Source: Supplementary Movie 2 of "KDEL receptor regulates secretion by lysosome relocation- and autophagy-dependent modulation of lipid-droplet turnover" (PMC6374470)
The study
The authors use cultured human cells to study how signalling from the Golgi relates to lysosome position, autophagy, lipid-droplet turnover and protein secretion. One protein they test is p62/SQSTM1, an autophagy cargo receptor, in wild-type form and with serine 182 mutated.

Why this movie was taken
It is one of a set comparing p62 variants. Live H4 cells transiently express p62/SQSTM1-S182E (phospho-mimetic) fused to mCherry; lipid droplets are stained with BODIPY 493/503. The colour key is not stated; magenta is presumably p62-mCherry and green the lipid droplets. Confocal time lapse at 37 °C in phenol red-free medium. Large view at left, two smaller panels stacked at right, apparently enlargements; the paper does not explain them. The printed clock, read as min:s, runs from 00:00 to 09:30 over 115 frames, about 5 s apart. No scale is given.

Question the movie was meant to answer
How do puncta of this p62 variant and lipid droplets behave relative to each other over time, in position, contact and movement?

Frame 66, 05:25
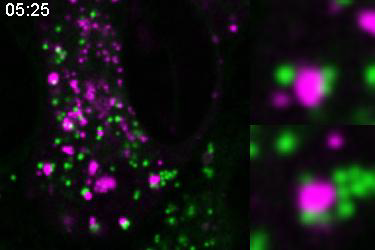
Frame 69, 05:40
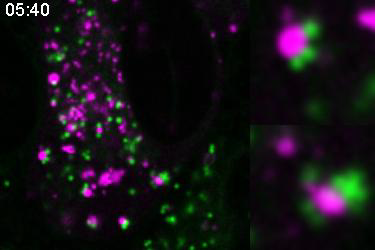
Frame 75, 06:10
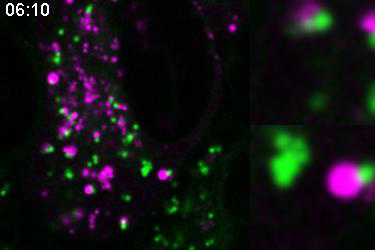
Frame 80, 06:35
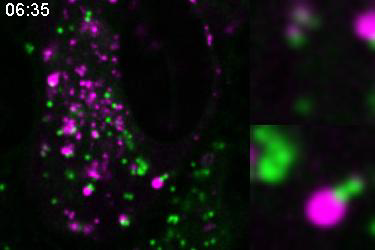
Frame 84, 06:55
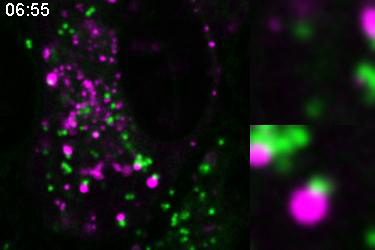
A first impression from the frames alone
Released droplet group stays together and refolds with almost no visible p62. The group touches one side of the p62 body at 05:55, is separate by 06:10, and then changes from packed to curved by 06:35 without scattering. One droplet stands apart at 06:30. If p62 were the only glue, the droplets should drift apart once they leave it. Droplet-droplet tethers, sparse p62 below detection, a shared ER or cytoskeletal site, or an unlabelled membrane could hold them. p62 would then be handling preformed droplet clusters instead of single droplets. Defocus and exchange of members between frames remain possible.

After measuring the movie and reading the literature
Fat-droplet clump leaves p62 body mostly intact
In one cell, a clump of fat droplets came off a large p62 body and stayed together, but it was clear of visible p62 for only about three frames, and similar clumps exist in neighbouring cells without labelled p62.

Lipid droplets often gather in clumps. The first reader saw one leave a large p62-S182E body, stay together with almost no p62, and inferred that p62 is not its only glue. Nothing here can test that cause directly: there is no p62 loss, no tether loss and no volume imaging.

What is seen is one event in one cell. The group touches the body at frame 72 and is 7 px clear at 73; its area and signal stay broadly steady through 78. But the enlargement crops out nearby p62. In the main view a dim punctum touches the group at 74, others lie beside it at 77-81, and one is docked from 83. Only frames 73, 75 and 76 are clean, and no clean run exceeds two frames. That is too short to show that droplets failed to scatter. The 'refolding' crosses a defocused frame, 79.

The stronger evidence is elsewhere. In two measured unlabelled cells, multi-droplet clusters persist without labelled p62: the neighbour in this movie for frames 1-11, and a cell in Movie S1 for all 31 frames. A raft in S4 looks similar by eye. My earlier statement that this held in four of four other movies did not survive a check: the long runs in S3 are droplet pairs, those in S5 single large droplets, and those in S4 mostly edge objects. These unlabelled cells presumably still contain endogenous p62, so they show only that p62-mCherry is not required.

The release itself did not repeat: none in four other movies, with the S3 candidates judged from positions and areas. Clusters in the main movie touch labelled p62 in 55% of cluster-frames, against 39% for displaced copies. Association is therefore above this null, but chance contact is frequent, and a later p62 contact is weak evidence of a hand-over.

The best reading is ordinary droplet clustering, with p62 bodies meeting and leaving clumps (about 0.6). Small or dim p62 as the glue is the main rival (about 0.25). The mechanism is untested.

The paper counts p62-droplet contacts and joint speeds; Fig. 8d-e contains clusters but the text does not discuss their cohesion or release. The nearest paper opened, PMC3692517, already shows droplet clusters fragmenting into smaller clusters that move as units in Plin1-expressing cells. What remains new is a single example beside p62-S182E, of modest interest.

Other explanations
A. Small or dim p62 puncta hold the group: about 0.25, raised after a check. For: touching at 74, near at 77-81, docked from 83. Against: not visible at 73, 75, 76; clusters without labelled p62 in 2 unlabelled cells. B. p62 body just out of plane: about 0.1. For: focus change at 70 and 79. Against: no dim halo seen at 75-76. C. Exchange of members plus defocus, so not one group: about 0.05 for 73-78; substantial for 66 to 72 and 79 to 83, where extra droplets join. D. Too short or too crowded to scatter: cannot be excluded, because the clean interval is two consecutive frames. E. Splice or compression artefact: rejected for the group itself (visible in the main view).

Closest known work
Nearest: PMC3692517 (opened by keyword): in HEK293 cells with Plin1, live imaging shows large droplet clusters fragmenting into smaller clusters that move apart as units. Same: clusters cohere and move as units without p62 being invoked. Different: Plin1 and isoproterenol; no p62. Left as new: only one instance of a cluster leaving a p62-S182E body and later lying at another punctum. PMC3764060 (opened by keyword): AUP1 monoubiquitination promotes clustering; discusses p62 tethering of ubiquitinated mitochondria as an analogy. PMC12669770 (opened by keyword): p62 layers enwrap droplets under ATG5 knockdown; static ultrastructure. PMC5614958 (opened by keyword): p62 in ethanol-induced lipophagy; no cluster handling in passages read. Abstract only: PMC4215711 (GRAF1a, droplet clustering); PMC7184029 (spastin-M1 and dispersion).

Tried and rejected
My first count, p62-free clusters in 4 of 4 other movies, was wrong: a check's montage shows that S5's runs are single large droplets, S3's are doublets and S4's mostly edge objects. Withdrawn. The peak counter also fails on saturated or blurred clusters (it scores the neighbour cluster as 1), so 'three or more' in the main movie rests on the images. A p62 threshold of 90 missed the dim punctum at 74; 60 is near the floor. Residual p62 in the group: not measurable. Following the group from 66 to 72: rejected, blurred at 69-71. Tracking a second neighbour cluster failed at 73-75.

